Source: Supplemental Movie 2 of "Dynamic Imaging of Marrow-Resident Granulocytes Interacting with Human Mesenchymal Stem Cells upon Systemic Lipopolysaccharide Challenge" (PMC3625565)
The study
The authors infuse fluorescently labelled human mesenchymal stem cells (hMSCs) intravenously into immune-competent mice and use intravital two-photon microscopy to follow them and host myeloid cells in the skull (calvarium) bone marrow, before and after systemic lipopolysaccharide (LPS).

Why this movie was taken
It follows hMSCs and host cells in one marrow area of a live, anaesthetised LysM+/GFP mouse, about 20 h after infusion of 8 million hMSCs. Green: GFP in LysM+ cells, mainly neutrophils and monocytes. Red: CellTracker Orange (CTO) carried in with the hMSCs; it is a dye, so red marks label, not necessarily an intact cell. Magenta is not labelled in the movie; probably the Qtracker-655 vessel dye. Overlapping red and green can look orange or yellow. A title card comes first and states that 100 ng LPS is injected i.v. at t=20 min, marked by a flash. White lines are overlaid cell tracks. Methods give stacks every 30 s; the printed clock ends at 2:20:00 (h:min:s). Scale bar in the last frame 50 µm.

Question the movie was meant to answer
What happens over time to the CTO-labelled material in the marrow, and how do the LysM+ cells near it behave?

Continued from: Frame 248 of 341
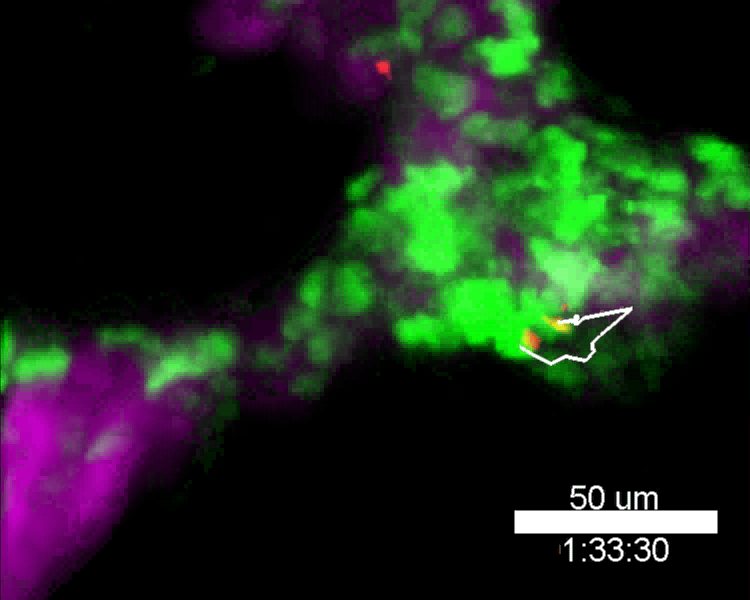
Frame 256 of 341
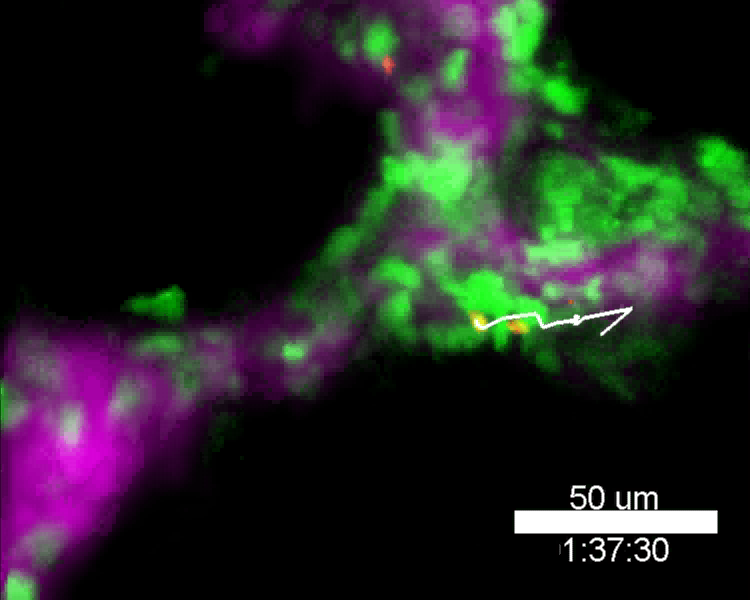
The pocket empties fastest now, about 77 min after LPS. Its GFP signal drops by about a fifth within these 4 min, to roughly half its baseline, and the broad LysM+ mass at the vessel compacts by 1:35:30 and then shrinks, exposing Qtracker signal in the junction and in the side branch through the pocket. LysM+ cells still fill about a third of the narrow arm, net movement there is outward, and some line up along the vessel margin. This fits LPS-driven mobilisation. Bleaching explains it poorly, because the brightest cells along the vessel have not dimmed to match, but no vessel-wall crossing is seen and a shift in depth may contribute, since vessel signal brightens.

The outer CTO piece travels on inside the LysM+ layer, now overlapping GFP throughout. It covers about 19 µm toward the vessel in 4 min, in bursts of about 7 µm/min with slower phases between, and passes the other punctum, which hardly moves until 1:37:00. Burst-and-pause movement past a stationary neighbour fits transport by a LysM+ phagocyte and makes drift unlikely. It also suggests two separate carriers. The stationary punctum loses most of its GFP overlap at 1:35:00–1:36:00, then regains it, so my view that it stayed inside one LysM+ cell was too firm. The vessel-margin speck persists.

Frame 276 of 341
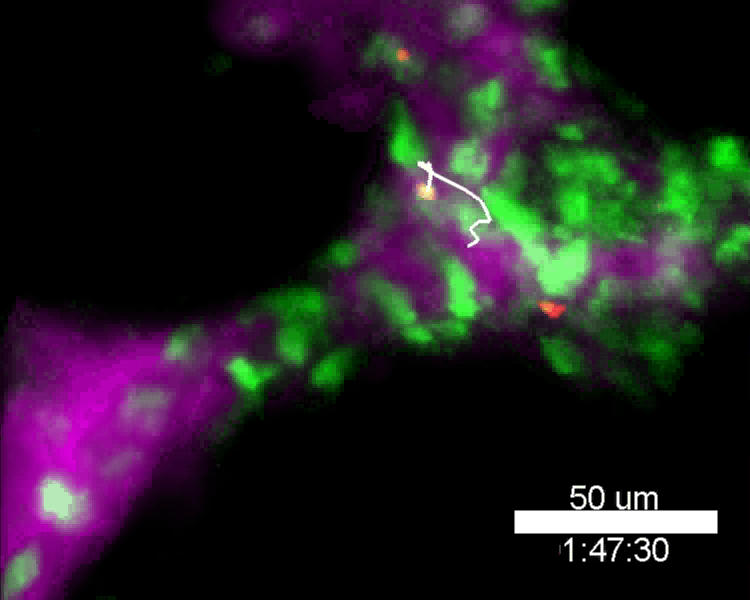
The tracked CTO piece crosses from the pocket's edge over the vessel toward the opposite margin, ending about 35 µm from its start. It moves about 9 µm/min until 1:39:00, slows, bursts at about 12 µm/min between 1:42:30 and 1:44:00, pauses, then doubles back about 7 µm by 1:47:30. Persistent GFP overlap strengthens the case for a migrating LysM+ phagocyte. It ends over Qtracker signal, but entry into blood cannot be told from passage above the vessel.

The other punctum lags, shifting only about 10 µm. A LysM+ cell overlaps it again at 1:44:00, yet it is CTO-only by 1:47:30, so stable uptake is now doubtful; it may be debris or sit in a GFP-low carrier. The vessel-margin speck persists.

About 87 min after LPS the depletion is being held, not reversed: the pocket keeps only about half its baseline GFP, the vessel junction drops to less than two thirds of its own, and separate, often elongated LysM+ cells line the narrow arm with a weak outward bias. Earlier gatherings and dispersals left the pocket full, so this lasting loss is different and fits mobilisation, though a change of depth could add to it.

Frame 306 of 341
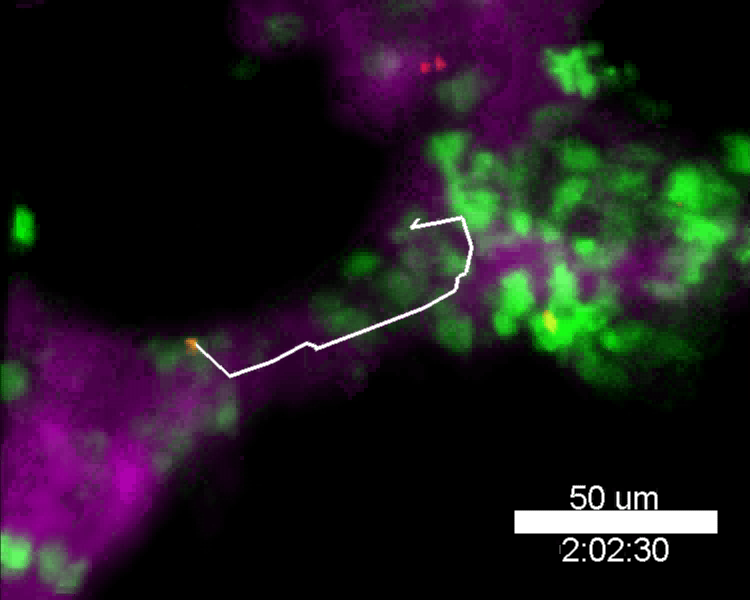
The tracked CTO piece switches from wandering at the pocket to long-range transport along the vessel. Until 1:57:30 it zigzags around the junction, returning to the pocket side by 1:50:00, so the earlier crossing was not an exit. It then covers nearly 70 µm along the narrow arm by 2:02:30, in long, fairly straight legs averaging about 14 µm/min, the fastest covering about 29 µm between 1:58:30 and 1:59:30. GFP lies at or beside it throughout, though faintly by the end. This favours a neutrophil or monocyte carrier crawling along endothelium over a resident macrophage or free debris; monocytes patrol microvessels at roughly 9–19 µm/min in other organs (PMC5742122), and blood flow would be far faster. Luminal and outer-wall routes cannot be distinguished, and brief detachment remains possible.

The other punctum stays near the pocket's edge and is embedded in GFP-bright cells by 2:02:30, so uptake is plausible again. The vessel-margin speck appears as two pieces at 2:02:30, still without GFP overlap.

The piece leaves by the same route as the LysM+ stream. The pocket has thinned further, to under half its baseline GFP, and cells regroup at the junction only as loose, small groups.

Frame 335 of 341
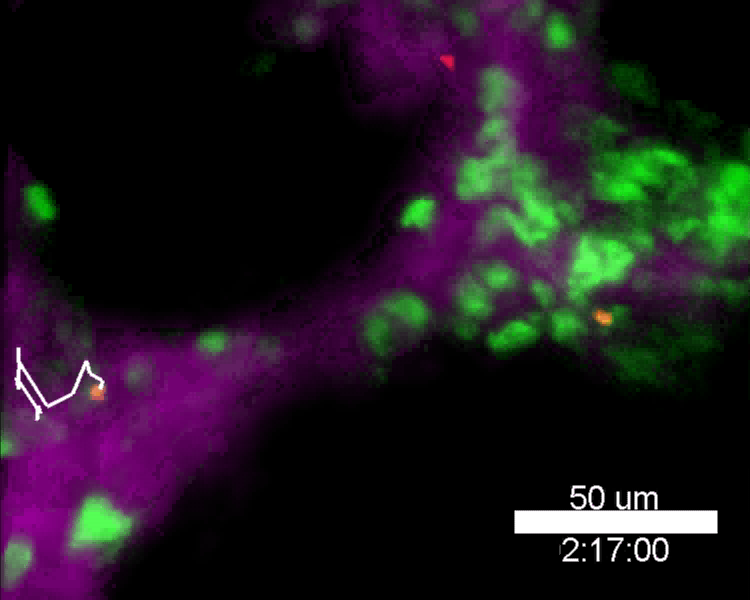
The tracked CTO piece is patrolling the vessel, with no sign that it is being cleared into blood. It hesitates and doubles back where the narrow arm opens until about 2:06:30, crosses roughly 50 µm into and over the wider part by 2:09:00 (about 20 µm/min), pauses, then turns along the far margin and comes back about 20 µm toward the arm by 2:17:00. Reversals that flow would not allow fit a crawling, probably wall-attached monocyte or neutrophil. GFP near it is often faint, though, and CTO is barely visible at several times, so the track partly bridges gaps.

The pocket-edge punctum slips out of the GFP-bright cells by 2:10:00, touches them at 2:14:30 and stands apart when that cluster breaks up by 2:17:00, so its embedding was again temporary. The vessel-margin speck is one piece again; its apparent split was not lasting.

Almost two hours after LPS the pocket holds at under half its baseline GFP with no sign of refilling. The narrow arm carries fewer LysM+ cells than at the height of the outflow, as if the readily released cells had mostly gone, while others crawl or pause in the wider vessel.

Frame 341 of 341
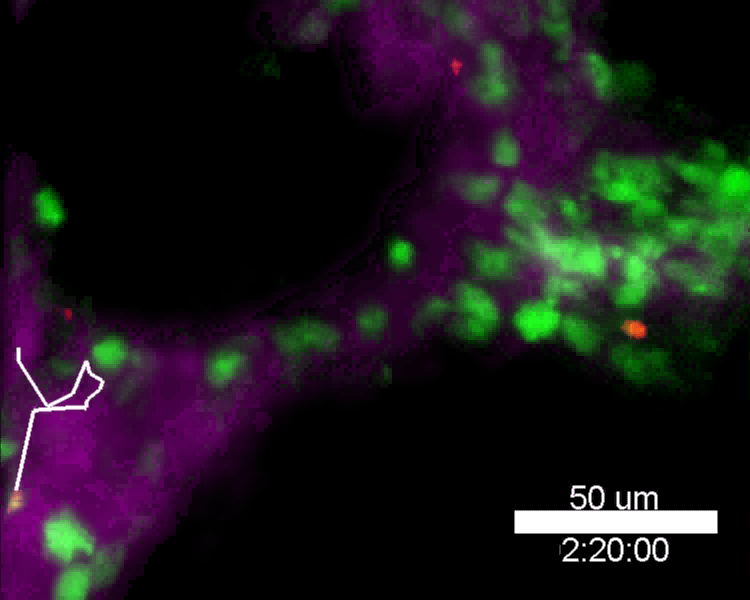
LysM+ cells stream out along the narrow arm, away from the pocket, in the last 3 min. A bright, elongating cell covers about 28 µm between 2:17:30 and 2:19:00 (roughly 19 µm/min, if one cell throughout), with slower cells behind it. This is outward traffic along the vessel, fitting fast crawling on endothelium. The pocket behind it keeps less than half of its baseline GFP, so cells have left it faster than they were replaced in view; LPS-driven mobilisation is the likeliest reason, but passage into flowing blood is unproven.

The tracked CTO piece creeps at about 5 µm/min until 2:18:30, then speeds to about 20 µm/min toward the far margin and down the wider vessel. Clear GFP overlap at 2:19:00 and 2:20:00 strengthens the case for a LysM+ carrier, although CTO is lost at 2:19:30. The pocket-edge punctum shifts about 8 µm away from the vessel with little GFP, perhaps in a GFP-low carrier. The vessel-margin speck overlaps GFP only at 2:18:30.

Overall, CTO here behaves mostly as hMSC-derived fragments, some probably carried by host phagocytes; no intact hMSC is demonstrated.

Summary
Skull marrow stores LysM+ neutrophils and monocytes around sinusoids, and its phagocytes can take up dying cells. Before LPS (0:00–0:20) the pocket was full and vessel-side LysM+ cells mostly kept their places, while CTO appeared as one larger body, puncta within GFP-bright material and a vessel-margin speck. The larger body (about 8 by 12 µm at 0:21:00) shed a piece at 0:25, shrank to about 4 µm by 0:39:30, rejoined a punctum around 0:51–0:58, and was a faint remnant by 1:04:30. LysM+ cells clustered around 1:10–1:18. From about 1:05–1:10 (45–50 min after LPS) traffic in the narrow arm quickened, and from about 1:12 it ran mainly outward, at up to about 30 µm/min. The pocket's GFP, within 10% of baseline for the first hour, fell to about half by 1:37 and stayed below half to 2:20. One CTO piece moved in bursts from about 1:25, then travelled nearly 70 µm along the narrow arm between 1:57:30 and 2:02:30. LPS-driven mobilisation is the likeliest cause of the emptying. Vessel-side cells stayed bright, so bleaching explains little; sideways drift (under 20 µm) was followed, but a depth change could contribute, and no cell was seen entering flowing blood.

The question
Largely for behaviour, not for uptake or cause. CTO behaves mainly as fragments that are shed, shrink, converge, separate and sometimes travel; no intact hMSC is demonstrated. LysM+ cells touch, surround and overlap these fragments, and some probably carry them, while the LysM+ population shifts from staying put to streaming out. Frame 103 shows the larger body and a full pocket, frame 196 only small CTO pieces, frame 256 a tracked GFP-overlapping piece in a half-emptied pocket, and frame 341 that piece far along the vessel. Phagocytosis remains an inference: projected overlap cannot prove engulfment, and the track bridges gaps in CTO signal. Contact and fragmentation preceded LPS; the outflow did not. Neither movie has a vehicle control, and the companion movie, at another site given the same dose, loses only about a seventh of its GFP, so the strong emptying may be local.

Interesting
1. Vessel traffic switches from sedentary, with slow creeping toward the pocket at 0:40–0:50, to a fast outward stream as the pocket empties. LPS-induced chemokines could unlock the store; G-CSF also raises marrow neutrophil speed and release (PMC7683517). Sure of the switch, fairly sure of depletion, unsure that LPS alone caused it. Test: vehicle against LPS with deeper stacks, blood counts and CXCR2 blockade.

2. The tracked CTO carrier leaves by the same route at about 14 µm/min, with later reversals, within the range of patrolling monocytes (PMC5742122). A phagocyte could thus spread hMSC material between marrow regions. Moderately sure of cell-borne transport, unsure of cell type or side of the vessel wall. Test: image Ly6G and CX3CR1 reporters in resolved z-stacks, blocking LFA-1 or Mac-1.

3. The vessel-margin speck persists despite repeated LysM+ contacts, even when overlapped at 1:21–1:27, though its visible area roughly halves by the end. It may lack "eat-me" signals or already sit inside a GFP-negative cell. Persistence is fairly sure, the cause unknown. Test: label phosphatidylserine with annexin V, and macrophages and endothelium with antibodies.

